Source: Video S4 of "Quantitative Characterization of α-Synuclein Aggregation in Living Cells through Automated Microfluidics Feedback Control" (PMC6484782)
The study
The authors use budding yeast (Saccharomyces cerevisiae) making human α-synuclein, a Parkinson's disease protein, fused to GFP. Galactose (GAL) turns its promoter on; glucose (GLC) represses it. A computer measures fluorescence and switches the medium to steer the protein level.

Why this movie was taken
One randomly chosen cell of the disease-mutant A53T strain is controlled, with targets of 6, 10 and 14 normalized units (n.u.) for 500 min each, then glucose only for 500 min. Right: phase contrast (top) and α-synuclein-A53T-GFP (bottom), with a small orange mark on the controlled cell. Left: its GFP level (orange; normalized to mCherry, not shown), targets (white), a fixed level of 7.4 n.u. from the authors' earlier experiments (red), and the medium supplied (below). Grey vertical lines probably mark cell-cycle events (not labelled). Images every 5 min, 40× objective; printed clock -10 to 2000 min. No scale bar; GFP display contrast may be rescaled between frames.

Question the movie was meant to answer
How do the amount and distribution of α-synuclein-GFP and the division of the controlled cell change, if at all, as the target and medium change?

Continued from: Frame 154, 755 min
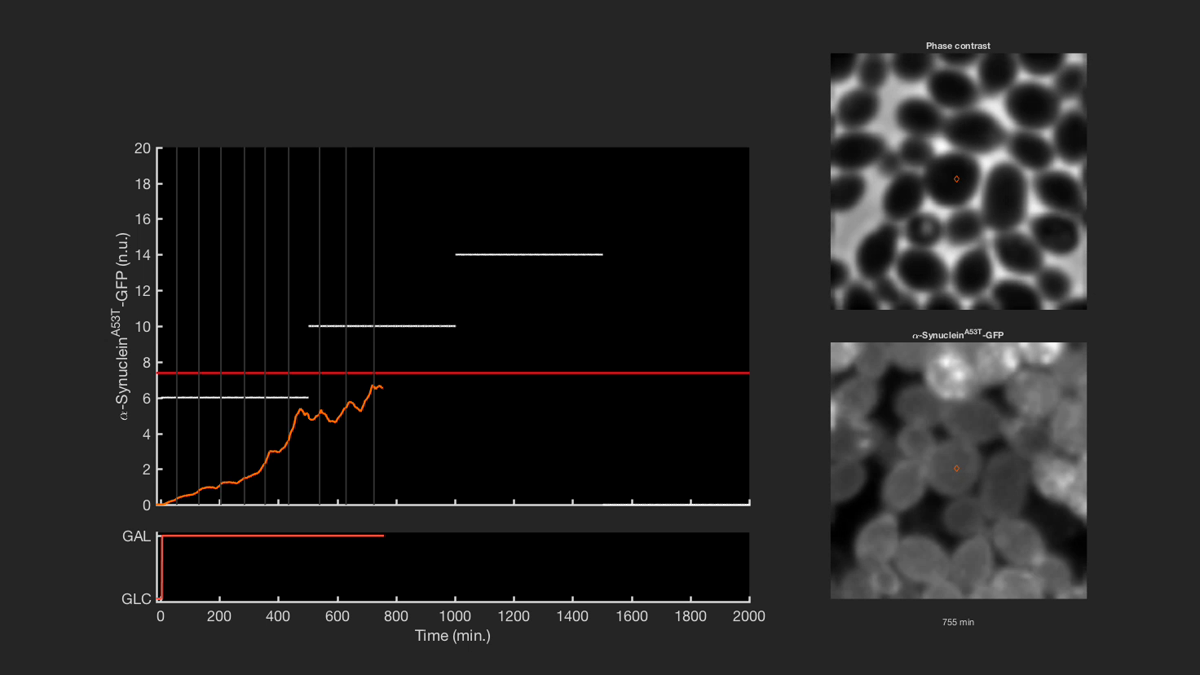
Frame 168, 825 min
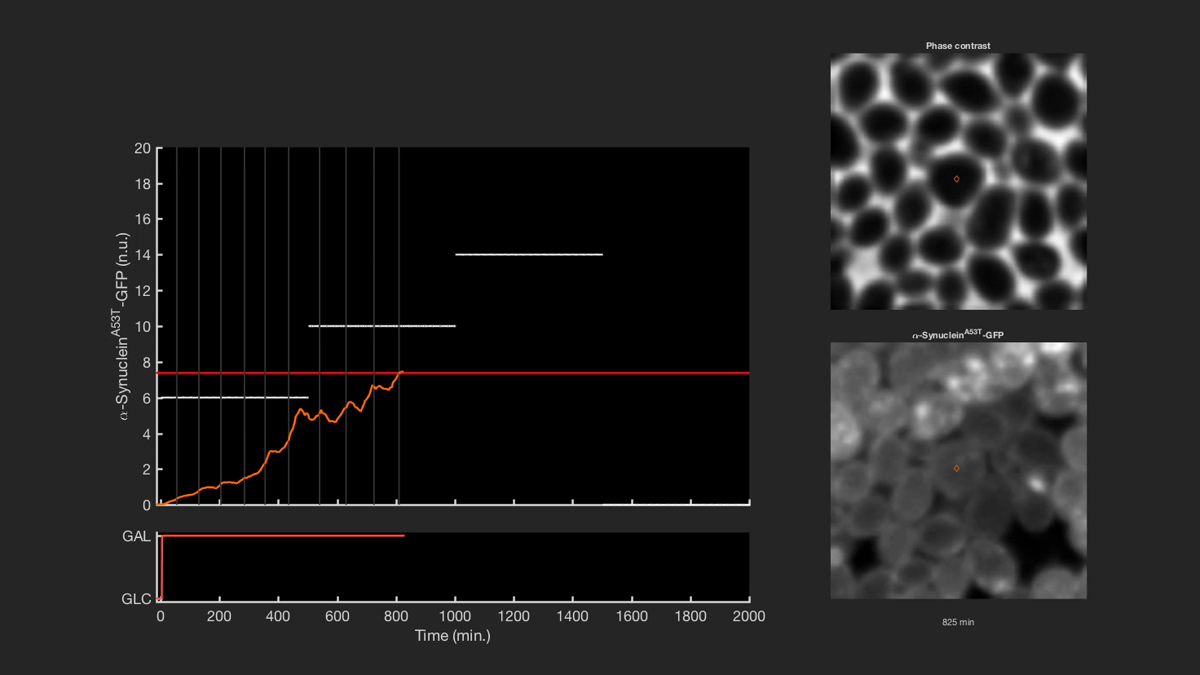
The controlled cell has brought α-synuclein-A53T up to the fixed 7.4 n.u. level for the first time, still in unbroken galactose and well short of the 10 n.u. target. Its level stays near 6.5 n.u. until about 785 min, then rises quickly to about 7.4 by 815–825 min, so synthesis has again outrun dilution and degradation. A punctate, much brighter neighbour moves against it by about 815 min, so spill-over could contribute to the late rise.

If 7.4 n.u. is an inclusion threshold, reaching it has not yet produced a bright or lasting focus: the controlled cell is mostly diffuse with a weak rim, with only one or two faint specks near its edge around 805–815 min that neighbours could also cause. Its dimness is display rescaling. Nucleation may need more time.

The new line near 810 min gives a cycle of about 85 min, back from 90–105, arguing against progressive slowing by α-synuclein. The bud seen at 740–755 min has probably enlarged amid the crowding; a new one is not clear. The pale-centred shell has left view.

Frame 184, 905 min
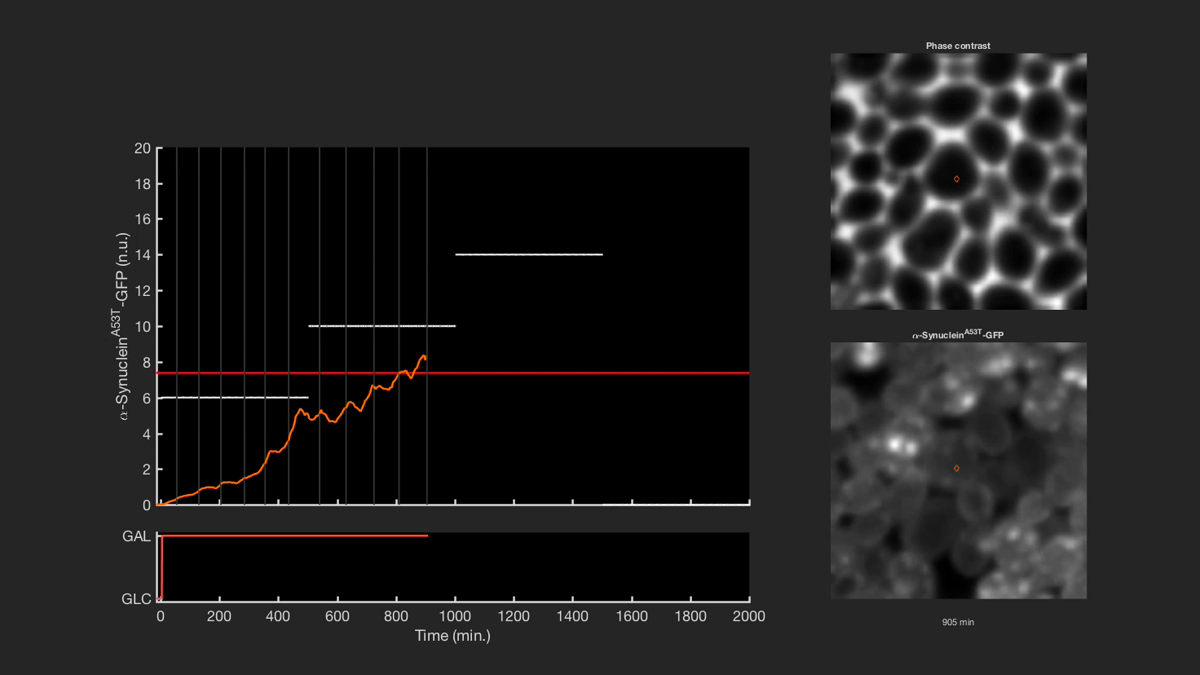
The controlled cell pushes α-synuclein-A53T clearly past the fixed 7.4 n.u. level, still without a bright focus. In unbroken galactose the level dips to about 7.1 near 850 min, climbs to about 8.4 by 895, then eases to about 8.1, remaining short of 10 n.u. Synthesis probably still exceeds loss on average. Faint specks reappear along its edge from about 885 min, possibly new small puncta, but neighbours press so closely that they cannot be assigned with confidence. The cell stays among the dimmest in view, which display rescaling alone cannot explain. Its neighbours probably carry more protein, and a falling mCherry reference or their spill-over could inflate its trace.

A punctate neighbour that passes beside it appears to gather several small puncta into one or two much brighter foci from about 865 min. This suggests coalescence or growth of inclusions, though a focus shift or rotation could look similar.

The new line near 905 min makes this cycle about 95 min. The controlled cell is therefore probably still dividing, slightly slower than early on, but no new bud can be distinguished in the crowd.

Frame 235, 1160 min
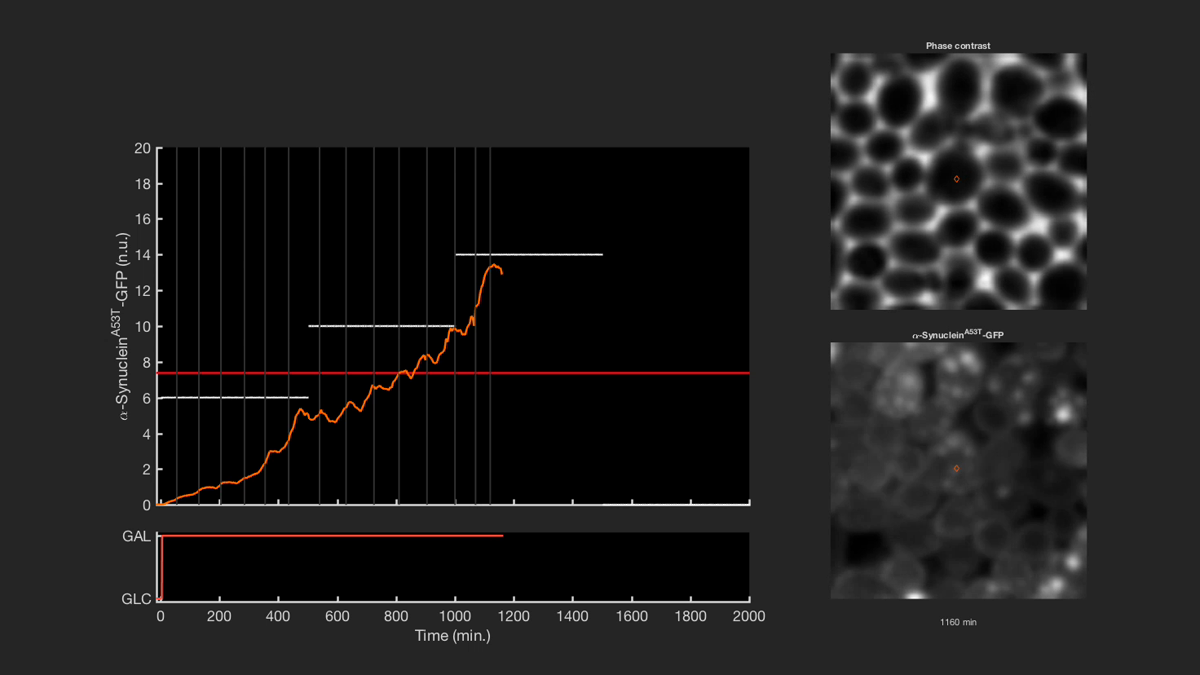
The controlled cell accumulates α-synuclein-A53T faster than it loses it, and lasting foci now form inside it. Its level reaches about 10 n.u. near 995 min, just as the target rises to 14, then surges from about 10.5 to 13.2 between 1060 and 1115 min. It peaks near 13.4 and eases to about 12.9 by 1160. Galactose is unbroken, so the surge was not triggered by the medium. The cell also brightens against its surroundings, from dimmer than the average field to about 1.3 times it, so the surge is at least partly a real gain and not only spill-over or falling mCherry.

Several weak specks are scattered over the cell from about 955 min. From about 1065–1075 min brighter ones stand out, and by 1090–1110 the cell holds a bright cluster near one end and a separate spot near the other, both persisting to 1160. They are probably inclusions or vesicle clusters, becoming obvious at about 11 n.u. Neighbours keep clear puncta too, and a few look pale-centred or grainy, possibly stressed or dying.

Lines near 1000, 1070 and 1120 min give cycles of about 95, 70 and 50 min. A small cell beside the controlled cell by 1120 min could be its bud. Fifty minutes is unusually short for this cell and may be misassignment in the crowd, but there is no sign of arrest.

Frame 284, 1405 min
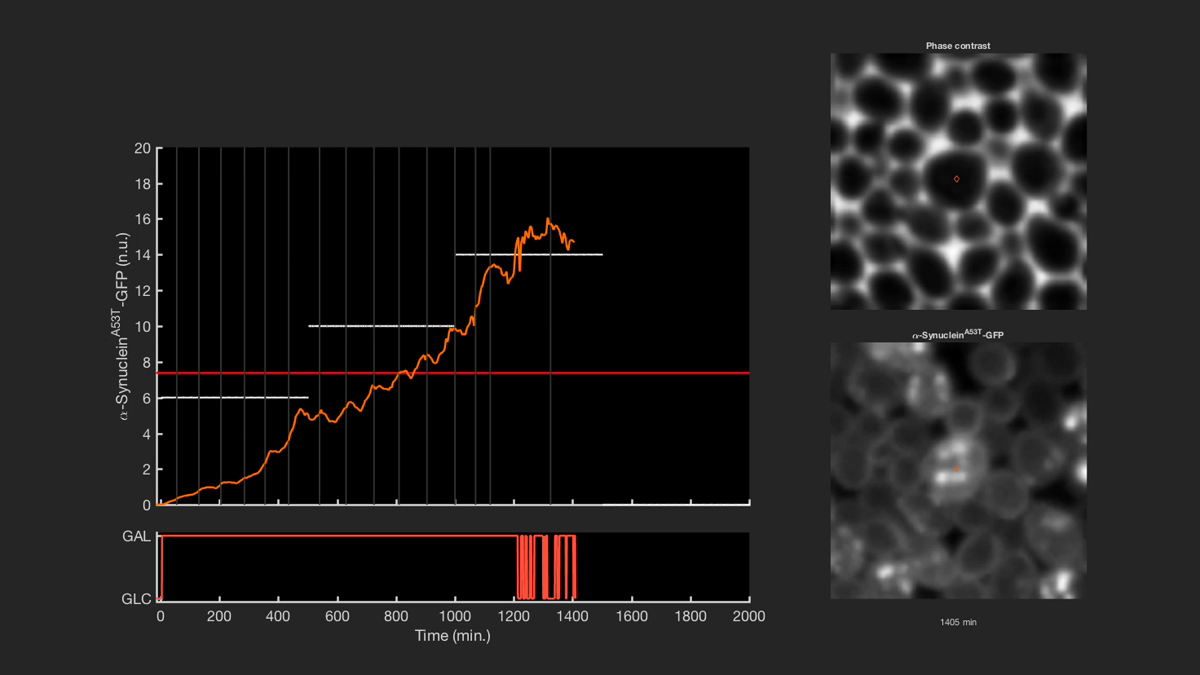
The controlled cell finally overshoots a target while its α-synuclein-A53T foci brighten. After dipping to about 12.4 n.u., its level passes 14 near 1210 min, so the controller gives its first glucose and then alternates sugars. The level still peaks near 16 around 1315 min before easing to about 14.7. Glucose probably curbs new GAL transcription within minutes, but existing mRNA, maturing GFP and long-lived protein keep the level high. Jumps of 1–2 n.u. around the first switches are too abrupt for synthesis or turnover, so measurement noise is likely.

The cluster and spot already present at 1160 min develop into four or five bright foci, which stand out increasingly from the cell's own cytoplasm until about 1300 min and remain at 1405. The cell rises from little brighter than its surroundings to more than twice as bright, so it now retains protein that its neighbours are losing or no longer making. Protein is probably moving into inclusions or vesicle clusters.

Only one new line appears, near 1325 min, about 205 min after the last, while the cell's projected area grows by about a fifth. This weakens my "no sign of arrest" reading: division has probably slowed, reducing dilution, although α-synuclein load, age, sugar switching or a missed event could explain the gap.

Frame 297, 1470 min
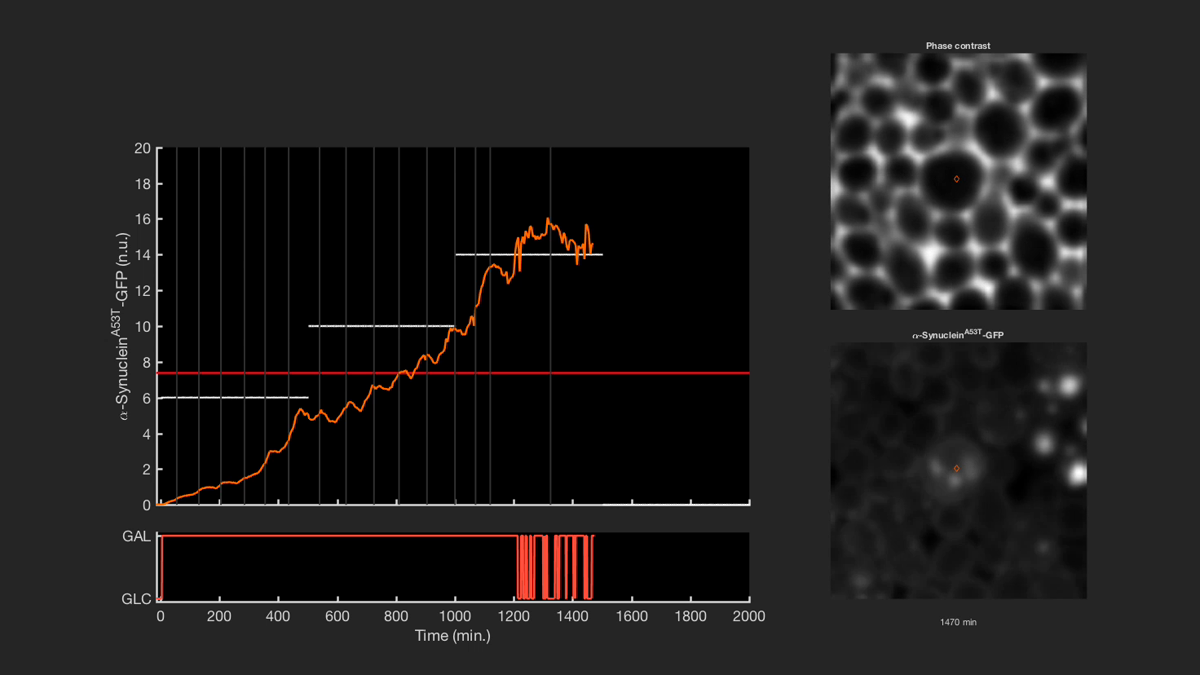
The controlled cell is now held close to its 14 n.u. target by alternating sugars, so production can be throttled even though stored α-synuclein-A53T clears slowly. The level dips to about 13.5 n.u. near 1415 min, spikes to almost 16 around 1445, and is back near 14–14.6 by 1470, with galactose on again. Swings of 1–2 n.u. within minutes again look more like measurement noise or spill-over than synthesis or turnover.

The cell's foci fall from four or five to three larger ones between about 1405 and 1445 min and stay that way, with no loss of total protein. Merging of mobile inclusions or vesicle clusters would explain this, though overlap along the line of sight could contribute. Their fading is mostly display rescaling to very bright neighbours, and the cell still outshines most cells touching it. Those may dilute their protein faster by dividing, whereas the controlled cell retains its own.

No line has appeared since 1325 min, about 145 min ago, and no bud is clear on the large cell. This strengthens the case for slowed division, without identifying α-synuclein as the cause.

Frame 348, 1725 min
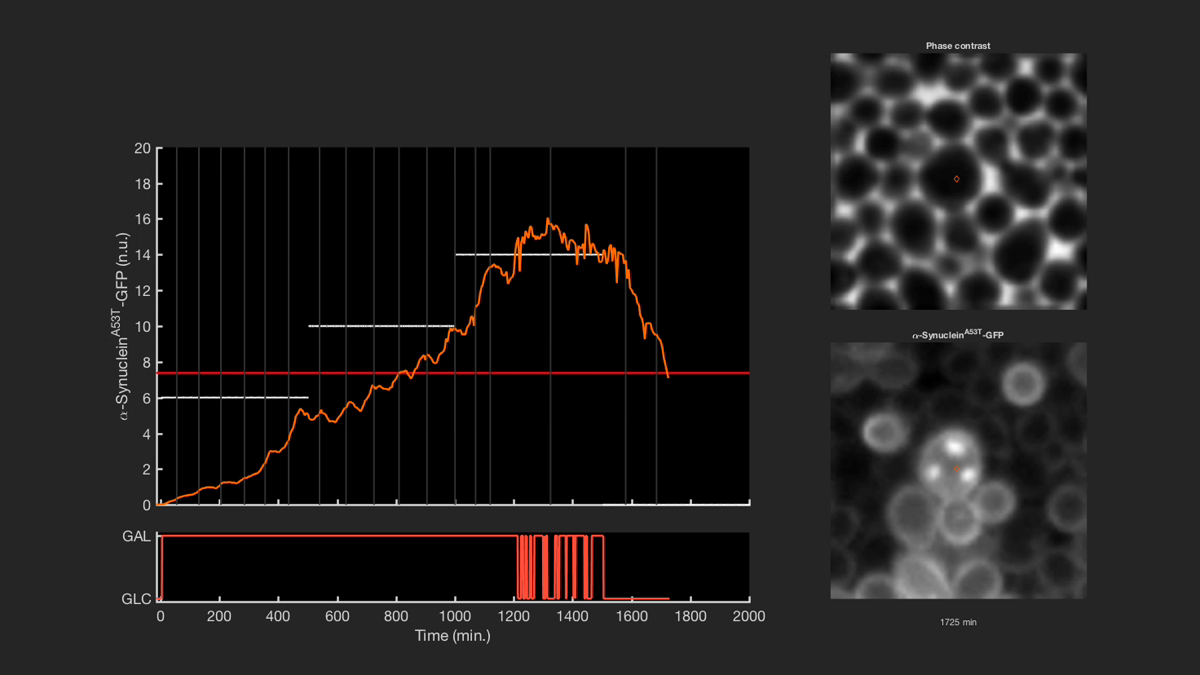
The controlled cell is now losing α-synuclein-A53T after the switch to sustained glucose near 1505 min, but its foci persist. The level stays around 14 n.u. until about 1570 min, then falls to roughly 9.5–10 by 1660–1690 and just below 7.4 by 1725. Glucose should repress new GAL transcription early, so the lag probably reflects residual mRNA, maturing GFP and stable protein in a cell that was barely dividing.

The fall begins close to a new line near 1580 min, about 255 min after the last. Another line near 1685 coincides with a bud: a small bright knob appears on the cell's edge and becomes a ring-shaped cell by about 1710. Resumed budding would dilute the protein, though degradation and a changing mCherry reference could contribute. The earlier slowdown thus looks at least partly reversible.

Three compact foci remain in the mother, two of them briefly merging or overlapping, while this new bud and other small touching cells show rims without clear foci. The mother is therefore probably retaining the inclusions, although one larger touching cell has faint specks around 1685 min. The foci's apparent brightening is display rescaling; their survival near 7.4 n.u. suggests they clear more slowly than the total protein.

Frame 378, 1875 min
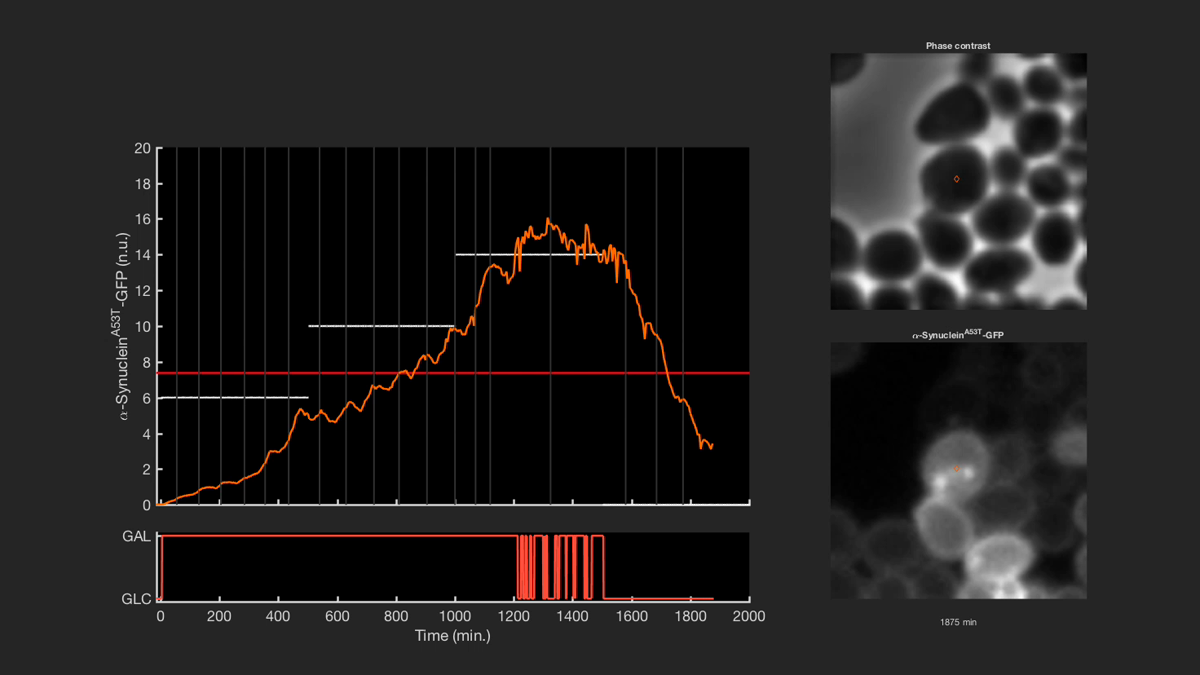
The controlled cell keeps clearing α-synuclein-A53T in unbroken glucose, and its foci become fewer and weaker. The level falls from about 7.2 n.u. to 6 by 1750–1775 min and to roughly 3.2 by 1840, then hovers at 3–3.7. A new line near 1775 min gives a cycle of about 90 min, close to the earlier rhythm, so the slowdown was largely reversible. It is followed by a small bud on the cell's edge from about 1785–1795 min. Since about 1570 min the level has dropped roughly fourfold across three lines. If each bud takes nearly 40% of the protein, dilution alone could explain this, although degradation may contribute.

The three bright foci dwindle to one dominant and weaker ones by 1775 min, are barely distinct at 1850, and appear as two small spots at 1875. Their contrast against the cell's own cytoplasm falls by more than half by 1840 and then partly returns, so display rescaling is not the cause and focus shifts must explain part of the change; disassembly or clearance could explain the rest. The new bud and the cell touching the mother below, possibly an older daughter, have rims but no clear focus, again compatible with mother retention.

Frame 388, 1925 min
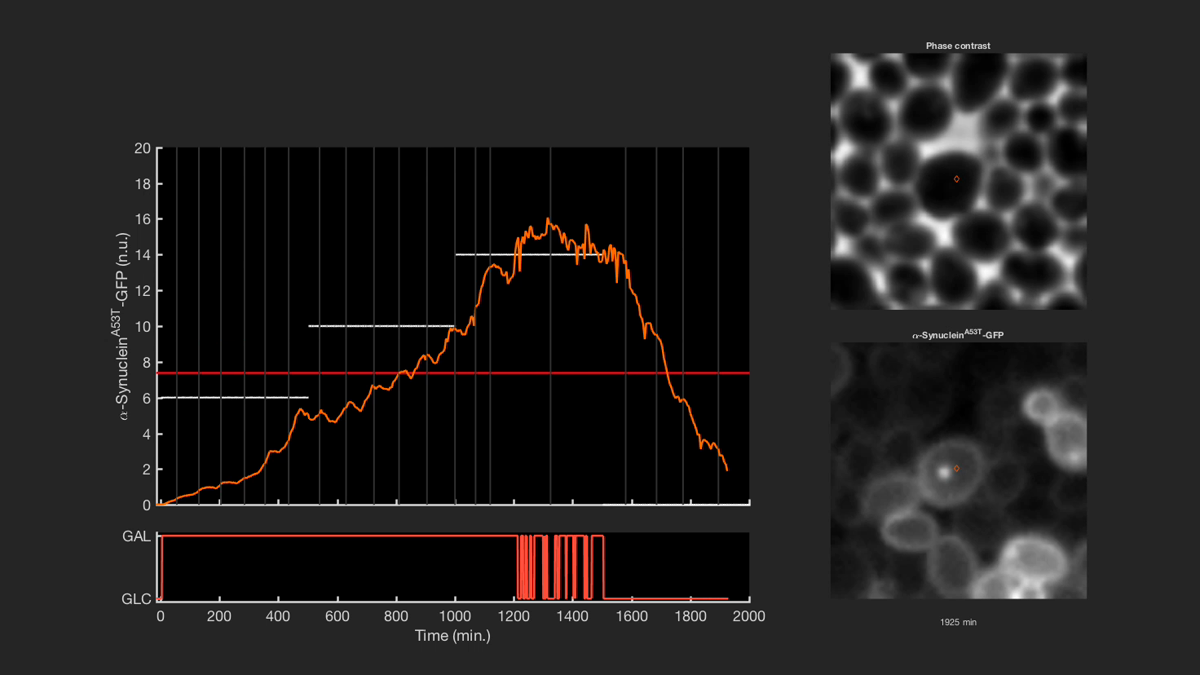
The controlled cell keeps losing α-synuclein-A53T in unbroken glucose, but its remaining protein is now split between a membrane rim and one compact focus. The level holds near 3–3.5 n.u. until about 1890 min, then drops to about 2 by 1925. Repressed synthesis and export into growing buds probably drive this. A loss of about 40% in 35 min is fast for dilution alone, however, so degradation, a changing mCherry reference or less spill-over as cells rearrange may contribute.

The two small spots become a single dominant focus within minutes, probably by merging or coming into focus together. It stays distinct while the cytoplasm dims and the rim stands out, so the barely visible foci at 1850 min probably reflected focus, and the inclusion is outlasting the diffuse protein.

A new line near 1895 min makes this cycle about 120 min, so division continues more slowly than the previous 90. Adjacent smaller cells, possibly descendants, show rims without clear foci, again compatible with mother retention.

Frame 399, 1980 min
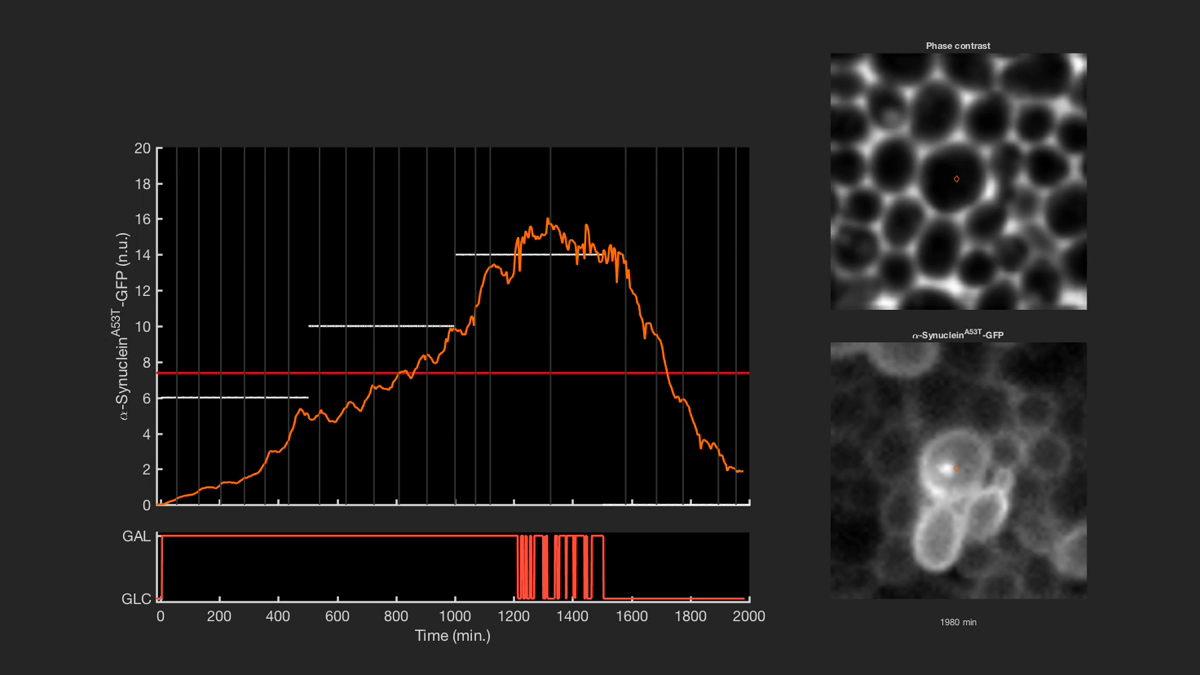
The controlled cell is down to a small residue of α-synuclein-A53T, and its loss has nearly stalled. After about 475 min of glucose the level hovers near 2 n.u., roughly one-seventh of its plateau and far below 7.4 n.u. One compact focus still persists beside a clear membrane rim, so an inclusion can survive well below the level at which foci became obvious. Slowly exchanging protein in the focus and membrane may now make up more of the signal, though measurement noise and a changing mCherry reference could mask further dilution.

A line near 1955 min comes only about 60 min after the last, so the 120 min cycle was not lasting slowing, although no new bud is clearly resolved on this cell.

The elongated cell that stays in contact as the colony rearranges, probably a daughter, has a rim but no focus, again compatible with mother retention. Many surrounding cells show only faint rims, consistent with dilution by division; their apparent brightening is display rescaling.

